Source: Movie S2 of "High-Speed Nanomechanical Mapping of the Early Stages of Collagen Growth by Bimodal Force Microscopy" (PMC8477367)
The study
The authors build a high-speed bimodal atomic force microscope that maps topography and mechanical properties together, and use it on purified monomeric bovine type I collagen (3 µg/mL) placed on freshly cleaved mica in phosphate-buffered saline with 300 mM KCl, pH 7.4, 22 °C. There are no cells.

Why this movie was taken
To follow the tip region of a single collagen microfibril. Three stacked panels show the same area at the same time: height (top, dark brown to white, 0 to 7 nm), elastic modulus, i.e. stiffness (middle, dark blue through light blue and red to yellow, 0 to 5 MPa; values for the bare mica were removed from the analysis), and loss tangent, a measure of energy dissipation (bottom, black and purple to white, 0.7 to 1.4). Colours are computed scales, not fluorescence. Peak force on collagen was 1.2 nN. Imaging was at about 1.1 frames per second; the printed clock runs from 0 to 254 s. Scale bar 100 nm.

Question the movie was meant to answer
How do the height, elastic modulus and loss tangent along and around one microfibril's tip behave over time, and how do the three maps relate to each other?

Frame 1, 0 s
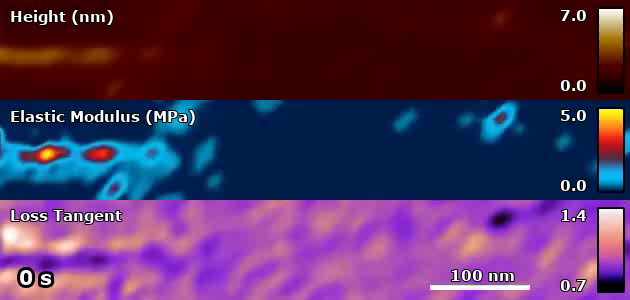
Type I collagen monomers are rod-like triple helices, about 300 nm long and 1.5 nm wide. With no cells present, they assemble spontaneously by packing side by side with a stagger of about 67 nm (PMC9642350). On mica in potassium-rich buffer, other work shows that they adsorb, align and join into thin microfibrils, which can lengthen when molecules dock at their tips. The experiment asks whether this tip advances, and whether newly arrived collagen is as stiff and as elastic as the established body.

At the start, one microfibril enters the field and its raised part ends after roughly 110 nm. It stands only about 2 nm above the mica, so it is probably one or two molecules thick. Its axis is stiffest at two spots of roughly 3–5 MPa, separated by softer collagen, so packing along it is probably uneven. The same axis has a low loss tangent, meaning it stores relatively more of the indentation energy, while its flanks are more dissipative. Soft material of about 1 MPa surrounds the body and continues some 60 nm past the raised end. There a weak third spot of nearly 2 MPa sits about 50 nm ahead of the second, on collagen about 1 nm tall. Single collagen molecules on mica in water stand slightly more than 1 nm (PMC13463538), so one molecule may already lead the tip. A separate speck farther ahead is also stiffer and less dissipative, and may be a small adsorbed collagen piece.

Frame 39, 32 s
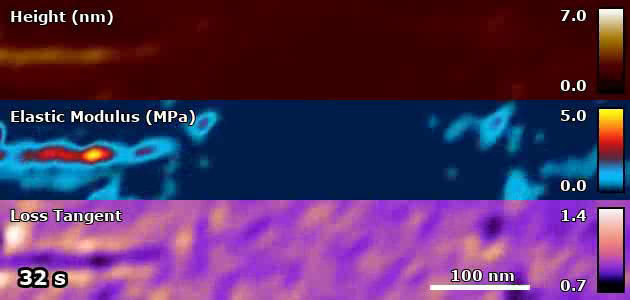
The microfibril has not clearly lengthened, but the collagen at its end seems to be becoming more ordered. The main raised body still ends near 110 nm. Ahead of it, the ragged soft fringe narrows by 27–32 s into a slim extension in line with the axis, reaching about the same distance as before. By 32 s this extension has a core of about 2 MPa and a more continuous low-loss line, on collagen that still stands only about 1 nm tall, as at the start. Probably loosely held molecules are settling into alignment with the body, though the stiffer core is seen only in this last frame and a similar weak spot was there at the start.

Within the body, the stiffness maximum passes from the rear spot to the one nearest the tip over several frames, and the soft gap between them fills in. Height hardly changes, so tighter packing or firmer attachment to mica is more likely than an added layer. The distant speck fluctuates but persists, while the faint strands near the tip come and go, perhaps weakly bound molecules or noise near the mica cutoff.

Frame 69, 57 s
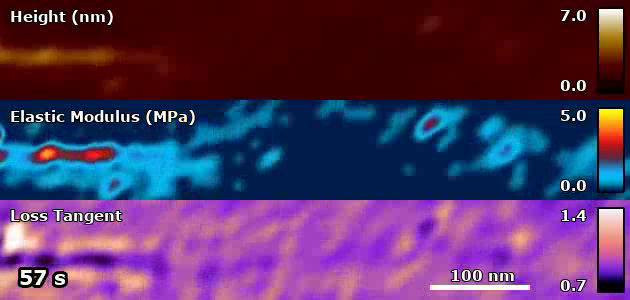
The microfibril still has not advanced, and the apparent ordering at its tip proves reversible. The slim extension briefly stiffens to about 2.5 MPa at 36 s, then weakens unevenly until only broad, soft material of about 1 MPa remains by 57 s. Its faint height trace and low-loss line still reach about 160 nm, so collagen probably remains there but is loosely held, rather than having detached.

In the body, the stiffness maximum returns to the rear spot while height stays steady. This weakens my earlier idea of lasting tighter packing; fluctuating molecular contacts or variable indentation on such thin collagen fit better.

Beside the body, a compact patch that was already there at the start regains a stiffer core and slight height from about 49 s, probably a small adsorbed piece that has not joined. Far ahead, the original speck softens and loses its low-loss signature, so it did not persist unchanged. A stiffer, raised, less dissipative piece appears about 60 nm closer by 57 s, either a relocated molecule or a new arrival.

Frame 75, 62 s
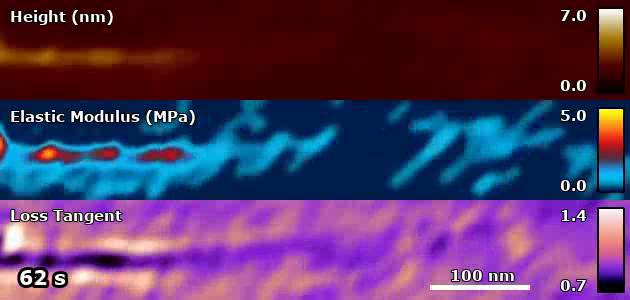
The microfibril now shows its first convincing advance. Collagen beyond the old raised end, soft at 57 s, develops a weak core at 58 s, a distinct roughly 2 MPa spot by 59 s, and a longer spot near 3 MPa by 62 s. Faint height now reaches about 190 nm, and the low-loss axis deepens. Probably loosely held molecules have packed against the body or a new one has docked. The earlier stiffening reversed, so permanence is unproven.

Stiff spots now repeat every 50–60 nm, suggestive of but shorter than the 67 nm stagger.

Farther ahead, separate soft patches link into a ragged strand reaching about 340 nm, while a continuous low-loss line forms along the axis with almost no height. This could be a single incoming molecule, detected mechanically before it registers as topography.

The side piece and the distant stiff piece lose their cores and height. They may have detached or moved, but no transfer to the tip is visible.

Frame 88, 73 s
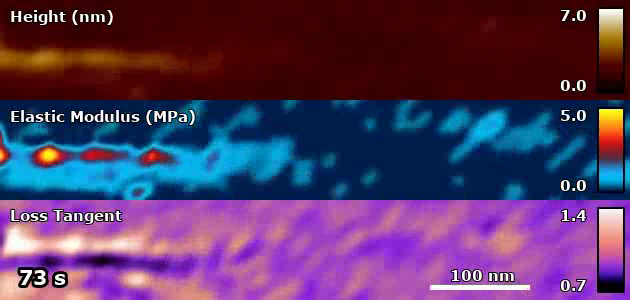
The microfibril keeps most of the length gained at 62 s and adds a little more. Faint height now reaches about 220 nm, and the strongly low-loss axis lengthens from about 155 to 190 nm, so that advance looks more like real docking than another brief fluctuation. The newest collagen is less secure: a fourth stiff spot appears near 210 nm by 68 s, peaks around 2 MPa at 70 s, then fades by 73 s. Probably its contacts with the body or the mica are still forming and breaking.

The older body also widens. A soft layer along the flank nearest the side piece grows from about 16 to 25 nm, and the rear of the body rises from about 2.4 to 2.9 nm. The opposite flank keeps its width, so a blunter probe is unlikely; collagen is probably gathering alongside. The stiffness maximum moves to the second spot, then back to the rear one at nearly 5 MPa.

Farther ahead, the soft strand retreats to about 290 nm and its low-loss line breaks up. This weakens my idea of a whole molecule lying along the axis; it may have been a mobile end, part of which packed against the tip while the rest moved or left. The side piece regains a stiff core at 68 s, then weakens, consistent with reversible adsorption without joining.

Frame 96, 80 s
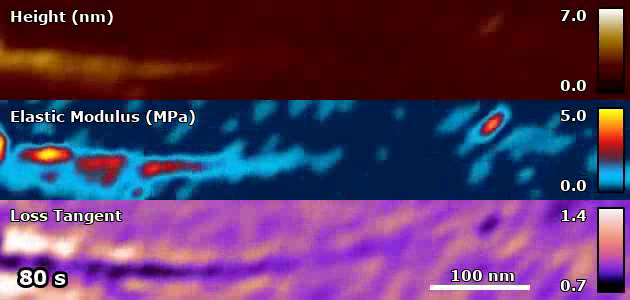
The microfibril now consolidates its newest segment rather than gaining much raised length. Height still ends near 220 nm, but the gap before the tip fills into a continuous taper. The fourth stiff spot returns by 76 s and briefly exceeds the third. By 80 s the two have merged into one core of up to about 3 MPa that weakens toward the tip, and the strongly low-loss axis reaches about 210 nm. The docked collagen has probably made more continuous contacts with the body and mica.

Beyond it, the broad soft fringe narrows into a slim strand reaching about 340 nm, with a weaker low-loss line to about 290 nm. A mobile end may be aligning again, as before the last advance.

Around the second spot, stiffness and height widen toward one flank, and the distal segment shifts 5–10 nm that way while the rear spot stays put. A molecule may be packing alongside, or the segment bending. The side piece remains separate.

Far ahead, a small piece stiffens to about 3 MPa with low loss, consistent with firmer adsorption.

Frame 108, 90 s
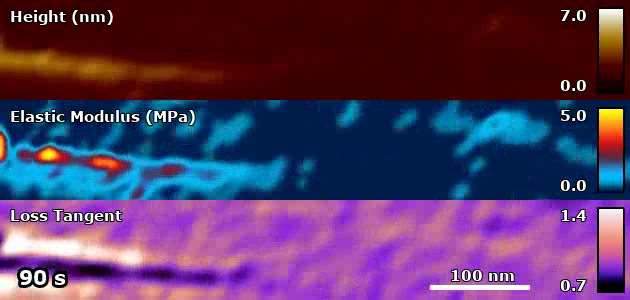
The microfibril keeps its length, but its newest contacts loosen again. Faint height still ends near 220 nm, while the merged stiff core at the tip splits by 87 s into spots near 170 and 215 nm. The outer one is barely detectable by 90 s, so the consolidation I described was temporary. Yet the strongly low-loss axis now reaches about 240 nm: the docked collagen can lose measured stiffness while remaining relatively elastic, so the two maps report different properties.

Beyond it, the soft strand bends toward one flank, then shortens to about 285 nm as its low-loss line fades. A mobile end probably swung away or detached without docking.

The second spot contracts from a broad patch into a compact, stiffer core, and collagen there rises from about 2.1 to 2.6 nm, so material beside it has probably packed onto the axis rather than left. The distal segment also shifts a further 5–10 nm, straightening the body, so bending contributes too. The dissipative flank lengthens to about 140 nm, perhaps reflecting looser edge contacts.

The far piece loses its stiff core by 85 s and most of its height, so its firmer adsorption was also reversible.

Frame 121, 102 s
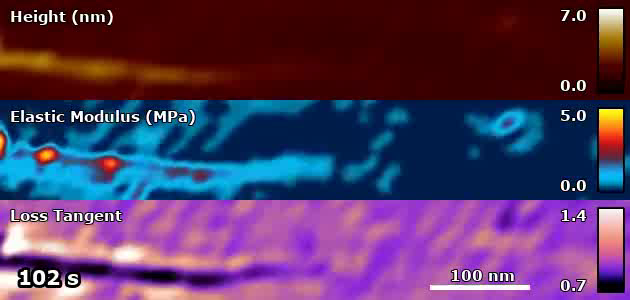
The microfibril's mobile end now swings back into line, while the collagen behind it becomes more elastic. From 92 to 98 s the soft material past the tip projects sideways, ending near 285 nm. By 100 s it lies roughly along the axis, and by 102 s it forms a broad, continuous strand to about 330 nm, with a weaker low-loss line almost as far. This favours swinging over detachment in my last note, although a new molecule could have replaced the old one. With little height and no stiff core, the strand is not yet firmly docked.

Behind it, the axis between 140 and 230 nm becomes more strongly low-loss, yet stiffness fluctuates: the second and third spots peak at 92–94 s, then weaken, and two modest cores remain near 175 and 200 nm. Contacts probably redistribute without the collagen leaving. The dissipative flank breaks into patches, so its lengthening did not last.

Far ahead, the separate piece contracts and regains a weak stiff core with low loss, again suggesting reversible adsorption.

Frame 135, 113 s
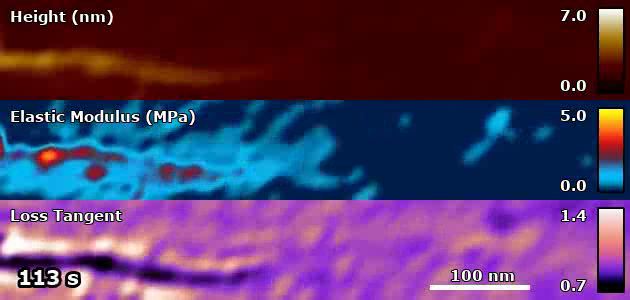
The microfibril docks part of its mobile end while the rest stays loose. From 103 to 107 s the realigned strand becomes more strongly low-loss out to about 335 nm, with very faint height appearing behind its end. By 112 s the outer part loses its low-loss signature and frays into a soft fork, then a broad fan, probably as contacts with the mica fail. A sharply defined low-loss axis remains to about 265 nm, with faint height roughly as far, up from 220 nm at 102 s. This second advance of some 40 nm is still soft, so elastic behaviour again precedes stiffness.

In the body, the second stiff spot splits into two about 20 nm apart, on either side of the height crest and single low-loss axis, as that segment bends 5–10 nm. Strands may be separating, though tip contact at the edges could mimic this.

A stiff side streak comes and goes. The far piece softens and flattens but stays weakly low-loss.

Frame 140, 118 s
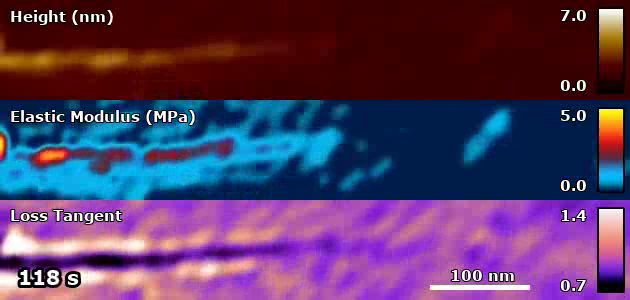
The microfibril's distal segment switches from one flank to the other and stiffens there. At 113 s it curved away beyond about 140 nm. By 115 s that low-loss branch is fading while a second grows some 20–25 nm across, and by 118 s only the second remains. The hinge coincides with a gap in stiffness, perhaps a weakly packed joint. The line is replaced rather than swept sideways, so the segment may have flipped faster than the imaging, with the fork an average of both positions; one strand detaching as another docks is also possible.

On the new path, elasticity again comes first: the low-loss line precedes a continuous 2–3 MPa core, which forms at 116–117 s and reaches about 235 nm, with faint height to about 290 nm. Contacts are probably zipping outward from the hinge. The fan I attributed to failing contacts at 113 s may instead have been the start of this switch.

Behind the hinge, the body straightens and the off-axis stiff spot weakens, favouring bending over strand separation.

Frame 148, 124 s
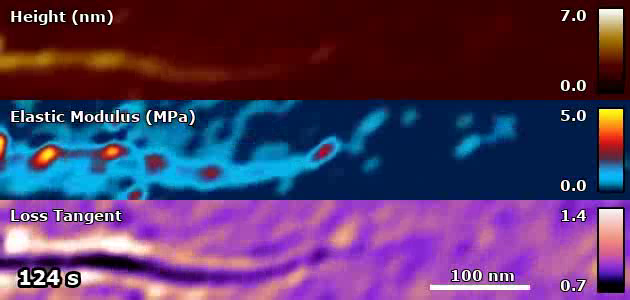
The microfibril's distal segment flips back toward the flank it left at 113–118 s, so that path was not a lasting attachment. On the old path, the continuous stiff core first breaks into spots and its outer part softens by 121–122 s. At 122 s two weak low-loss lines coexist about 25–30 nm apart, and by 124 s the newer one dominates. A roughly 2 MPa spot then appears near 210 nm, so elastic behaviour again precedes stiffness. This return makes a flexible segment switching sites likelier than one strand replacing another.

The tip does not follow. Near 325 nm, a small patch develops a stiff core from 121 s and keeps its place as the middle switches, with faint height now to about 335 nm. The segment probably bows between two anchors, the hinge and a newly secured end on the mica. This end may be a docked molecule, since the low-loss axis now runs continuously to it.

Behind the hinge, the body stays put while its second spot stiffens. The far piece breaks into weaker fragments.

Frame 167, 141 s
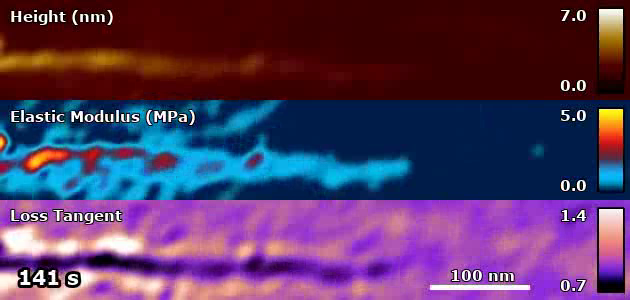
The microfibril releases its far anchor, straightens and reaches farther ahead. The end core weakens at 127 s and is lost by 130 s, so the end I called newly secured at 124 s was only briefly held. By 132 s the bowed segment is giving way to a straighter one, with low-loss behaviour weak beyond about 170 nm, probably while contacts re-form. By 136 s a straight soft strand reaches about 405 nm and stays there. Its low-loss axis then deepens to about 390 nm and very faint height follows, but it stays near 1 MPa, so elasticity again precedes stiffness. Straightening alone seems too little to explain some 70 nm, so a molecule has probably docked.

A stiff, low-loss piece lies about 30 nm beside the segment at 132 s. By 138 s a similar core sits within the strand near 255 nm, raised and strongly low-loss by 141 s: possible lateral incorporation, although the transfer itself is not resolved.

Behind the hinge, stiff spots spread into a nearly continuous band without added height.

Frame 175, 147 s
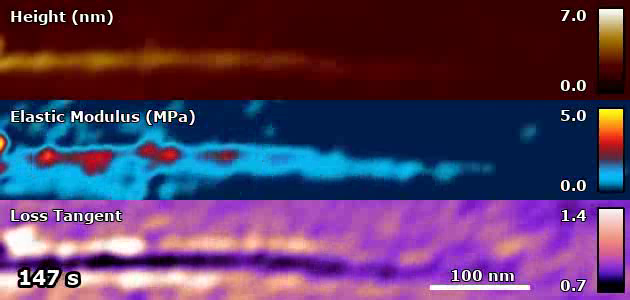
The microfibril thickens and consolidates its newly gained collagen while looser material probes farther ahead. Between 150 and 290 nm, height rises by about 0.5–0.7 nm and becomes more continuous, the beaded low-loss axis fuses into one strong line, and the segment shifts 5–10 nm into line with the body. This gain is about half the height of a collagen molecule on mica, so collagen is probably packing along the segment as well as settling more evenly on its neighbours and the mica.

The stiff core near 255 nm fades by 147 s while another, near 210–225 nm, grows, dims and returns. As height and low loss persist at 255 nm, the side piece I thought might have joined could have been absorbed, but a shifting contact fits equally well.

Beyond 405 nm, patchy soft material first reaches about 490 nm at 143 s, retreats to roughly 450 nm, then extends again. With very faint height and no lasting low-loss line, this is probably a mobile end or visiting molecule, not docked growth.

Behind the hinge, the rear maximum drops from above 4 to about 3 MPa and the stiff band separates into spots again, so that continuity was temporary.

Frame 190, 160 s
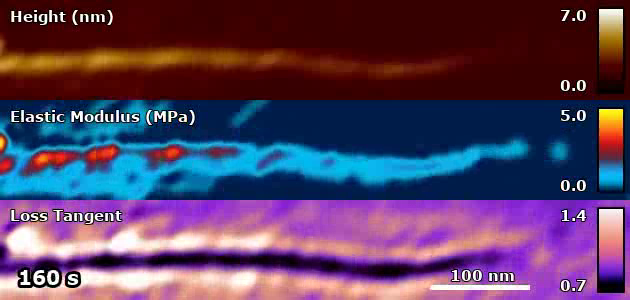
The microfibril now converts much of the loose material ahead of it into attached length, so what I called a mobile end or visiting molecule at 147 s probably supplied this advance. By 149 s the broken patches have become a continuous strand curving toward one flank. By 152 s a deep low-loss axis and visible height both extend to about 460 nm, up from roughly 340 nm. This quick step suggests an aligned molecule settling onto the mica and the existing tip. The new segment soon stands about 1.3–1.5 nm tall, close to one molecule. Slower lengthening follows, with soft collagen reaching about 525 nm and a detached patch just beyond, perhaps the next mobile end.

Most of the new segment stays near 1 MPa. A faintly stiffer core appears near 410 nm at 152 s and lengthens, so contacts may be starting to tighten there.

The body behind it thickens in the same seconds: collagen from about 60 to 180 nm gains 0.5–0.7 nm and reaches 3.3–3.5 nm at the second spot. The two rear spots stiffen, the first to above 4 MPa at 156–158 s before easing. Lengthening and sideways packing therefore probably proceed together. Four spots persist 50–65 nm apart, consistent with staggered packing. The dissipative flanks extend with the body, so they probably reflect its edges or tip contact there.

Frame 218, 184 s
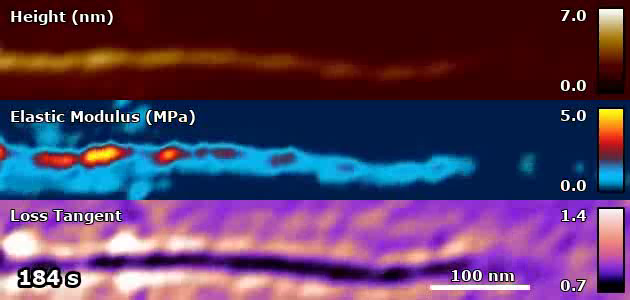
The microfibril has paused at its tip and is consolidating the collagen gained by 152 s. Height and the strong low-loss axis stay near 450–470 nm, while soft material beyond them repeatedly breaks and reconnects: patches reach about 580–590 nm at 164–168 s, a strand curves sideways to about 530 nm at 176–180 s, and only detached patches remain past 475 nm by 184 s. Mobile ends are probably sampling the tip without docking.

Behind it, a fifth stiff spot near 275–285 nm, barely formed at 160 s, persists at about 2 MPa from 164 s. It keeps the 50–70 nm spacing, suggesting that staggered contacts are extending into newer collagen. From 176 s, the distal height also becomes beaded at roughly similar intervals, though bending could contribute. The tightening I suggested near 410 nm did not last.

In the older body, the stiffness maximum shifts among three spots, then stays at the second, near 5 MPa, from 176 s with little height gain, again suggesting changing contacts rather than added layers.

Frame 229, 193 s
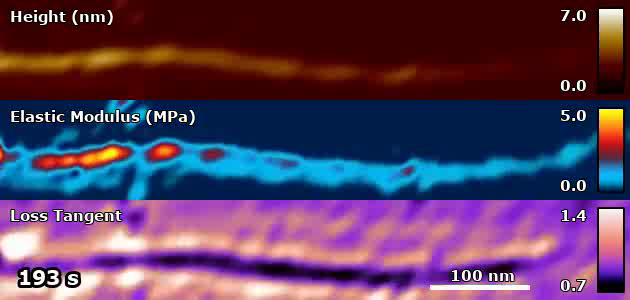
The microfibril now joins its tip to the loose collagen ahead, ending the pause seen at 184 s. Soft patches first gather ahead at 186–188 s, the outermost curving toward one flank. The tip then extends to about 500 nm by 192 s, and by 193 s the gap closes into a strand that leaves the field beyond about 590 nm. The low-loss axis reaches roughly 525 nm with very faint height nearly as far, all at about 1 MPa. A molecule already lying partly on the mica probably aligned and zipped onto the tip.

Near 410 nm, a stiff core returns, strengthens to about 2 MPa by 192 s and then eases. Just beyond it, the low-loss axis is interrupted and the old end's height bead fades, so this may be a remodelling joint between old tip and newcomer, though the core also lies roughly where the series of beads would place one.

At the other end, the old body starts to change. Its soft flank layer narrows from about 22–25 to 16–19 nm, and the deep low-loss axis fades there, from about 0.73 to 0.83, while farther along it stays strong. The layer added at 62–73 s is probably leaving or being drawn in. The fifth spot weakens, so the staggered contacts I inferred there are not yet stable. The first two spots nearly fuse without clear height gain.

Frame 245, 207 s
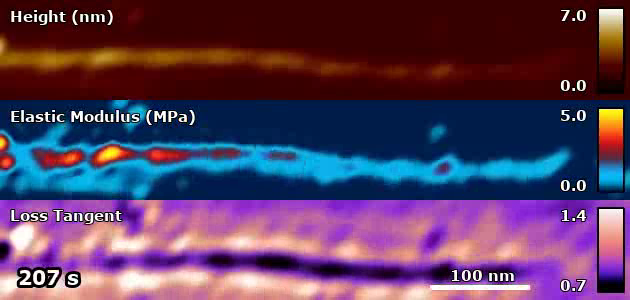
The microfibril connects its newest collagen to the old tip. The stiff core near 410 nm fades by 200 s, and a core forms about 35 nm farther out by 203 s, joined by a raised bead. The interrupted low-loss axis becomes continuous past this place as this happens, with weaker low-loss material to about 530–550 nm. Overlapping molecules may have slid at a joint, or neighbouring sites along the beaded axis may simply have exchanged strength.

The soft end breaks near 545 nm at 198 s, reconnects, then ends near 575 nm, so the strand leaving the field at 193 s was not lastingly attached there.

The old body keeps changing: its rear is about 0.3 nm lower than at 184 s, and its axis becomes more dissipative, near 0.88, although stiffness stays high. The fifth spot, weakening at 193 s, reaches nearly 3 MPa at 200–204 s before easing to about 2. As the rear pair separates, five spots lie 50–60 nm apart, again suggesting staggered contacts that persist while their strength fluctuates. The segment around the fifth spot shifts 5–10 nm, straightening the body. At the rear edge, a raised, stiff, low-loss piece appears alongside, possibly another collagen strand.

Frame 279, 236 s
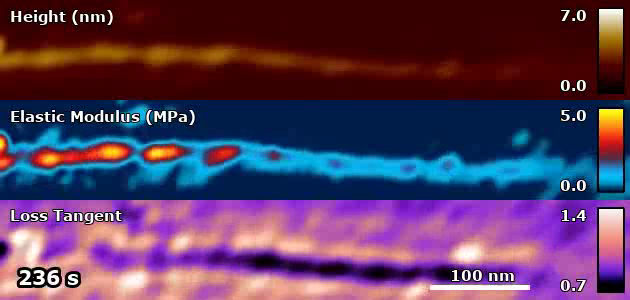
The microfibril slims and strengthens its old body while its tip gains no secure length. Between about 208 and 217 s, collagen at the second spot drops from about 3.2 to 2.6 nm, and the soft flank layer shrinks to about 12–13 nm, its width before 57 s. That layer has probably left or been packed into the axis. The third and fourth spots stiffen, the third from about 3 to nearly 5 MPa and the fourth from about 2 to above 3. With the first, second and weaker fifth, they remain near the same places, 50–60 nm apart. A faint sixth core near 340 nm roughly fits this spacing, so the staggered contacts may be extending, though it is barely above its surroundings.

The stiffest collagen is not the most elastic: the axis behind about 170 nm becomes less low-loss, near 0.9, while softer collagen between 260 and 500 nm keeps the strongest low-loss line. A worn probe would probably have altered both. Thinning alone does not explain it either: the body was as tall near 100 s, yet softer and far less dissipative.

At the outer joint, a raised core reaches about 3 MPa at 226–231 s, then fades, so the connection I described at 207 s is not yet stable. The soft end reaches about 590 nm at 212 s, breaks near 535 nm by 221 s, then reconnects raggedly; faint height reaches only about 520 nm. Oblique soft strands beside the body brighten and recede, perhaps weakly attached molecules.

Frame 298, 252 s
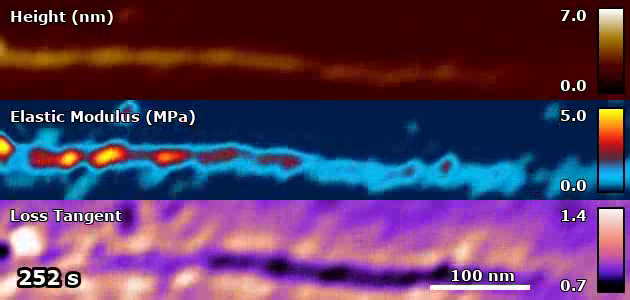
The microfibril stiffens its middle rather than lengthening. The fifth spot strengthens from 241 s to between 2 and 3 MPa and then spreads to meet the weakening fourth by 249–252 s. Height follows only briefly: the dip between these spots fills from about 1.7 to 2.0 nm and the fifth bead rises to about 2.2 nm by 241–246 s, then eases to about 1.9 nm. Collagen here had already reached that height by 160 s, so this is probably contacts tightening along docked molecules rather than a lasting extra layer. The faint sixth core I noted at 236 s fades, so ordering has not reached that far.

By 252 s height drops from about 1.5 to 1.1 nm just past 305 nm, giving the raised body a sharper end there, and the distal segment sits 5–10 nm to one side. This is probably a flexible junction between firmer and looser collagen. The low-loss axis crosses it, so the molecules probably remain connected.

At the outer joint, cores near 410 and 450 nm reach about 2 MPa at 249 s, then ease, again reversible. The soft tip separates from material ahead near 530 nm. Older, stiffer collagen behind about 200 nm still has only a weak low-loss axis, so stiffness and elasticity remain distinct.

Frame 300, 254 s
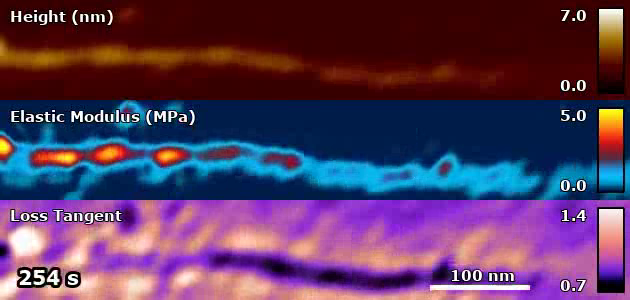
The microfibril ends the movie with its length unchanged, still redistributing contacts inside its body. Over about 2 s the third stiff spot, near 170 nm, rises above 4 MPa as the second eases slightly, with no matching change in height. That again fits shifting molecular contacts, or variable indentation, better than added collagen. The firmer body still ends near 305 nm at the flexible junction, and the fifth spot holds, though two seconds cannot show that it is permanent.

At the outer joint, weak cores near 400 and 445 nm persist while the low-loss line between them appears to thin, so this connection probably remains unsettled. The soft tip stays separate from the material ahead.

Over the whole movie, the raised body has gained nearly 200 nm, most of it in steps before 160 s. The old body also thickened from about 2 nm to above 3 nm, then lost part of that gain as its soft flank layer disappeared, its stiffness rose and its axis became more dissipative again. Stiffness came before deep low loss at the third spot (59–80 s) but after it farther out. Height, stiffness and elasticity therefore mature on different schedules, probably because they report different aspects of packing and attachment.

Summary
With no cells present, collagen triple helices assemble by packing side by side, and other work shows that mica aligns them as they do. Here the microfibril lengthened in steps. Loose collagen of about 1 MPa appeared ahead of the tip, moved or broke away, and sometimes settled into line, gaining height and low-loss behaviour and sometimes stiff spots. Faint height reached about 220 nm by 73 s. At 113–124 s the distal segment flipped between two paths and back. It then straightened (132–141 s), and visible height reached about 460 nm by 152 s, on collagen about one molecule tall. After a pause, the tip only briefly joined collagen ahead (193 s); faint height ended near 500 nm.

The body also thickened, then slimmed. A soft layer on one flank widened from about 12 to 25 nm at 62–73 s, and the body rose from about 2 nm to 3.0–3.5 nm by 160 s, mostly as the tip advanced at 141–160 s. From about 186 to 217 s the layer disappeared and height fell to about 2.5 nm, while stiffness stayed high. Stiff spots increased from two (with a weak third) to five, spaced about 50–60 nm. Docking and contact formation are my inferences; single molecules were not resolved.

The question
The movie answers partly: it clearly describes the three maps, but not what causes their differences. Height forms a tapering, beaded ridge that advances with the microfibril. Modulus is beaded at the same places, up to about 5 MPa in older collagen, near 1 MPa toward the tip and in the soft material ahead. Loss tangent is low along the axis, lowest near stiff spots, and higher on the flanks.

The maps share an outline and beads but not a time course. Spot stiffness fluctuates within seconds at nearly constant height. At the third spot stiffness preceded deep low loss (59 against 80–95 s); farther out low loss and height came together and stiffness followed or never came. By 254 s the stiffest rear collagen has only a weak low-loss axis, whereas softer distal collagen has a strong one. Thinness, edge contact and the limits of the scales restrict absolute values.

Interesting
1. The old body's deep low-loss axis comes and goes with its soft flank layer. Loss near the second spot was about 0.85 before 57 s, near 0.70 at 100–170 s, and about 0.90 after 216 s; the layer's width follows the opposite course. Loose, hydrated collagen alongside may change how the axis dissipates energy, and its departure may leave a denser core. The change is secure, since distal collagen keeps its signal, and height alone does not explain it: at equal height, the body was softer and less dissipative near 100 s than near 230 s. The cause is uncertain, because distal collagen is low-loss without so wide a layer. Test by varying force and frequency, or by washing out free collagen.

2. Stiffness and height beads repeat at about 57 nm, and height beads continue to about 445 nm, so the cores near 340, 410 and 445 nm may belong to the same series. This is below the 67 nm stagger (PMC9642350) and below the roughly 70 nm bands of mature microribbons in the companion movie. The beads may mark immature staggered overlaps. The spacing is fairly secure, the interpretation moderate. Follow the same microfibril until mature banding appears, and compare collagen lacking telopeptides.

3. The distal segment flips about a hinge (113–124 s), and a junction near 305 nm is present at the end. Loose joints may let ends search for docking sites. The path switching is clear; that purpose is speculative, and the probe may drive it. Vary peak force, scan direction and potassium concentration, and compare the flipping and docking rates.

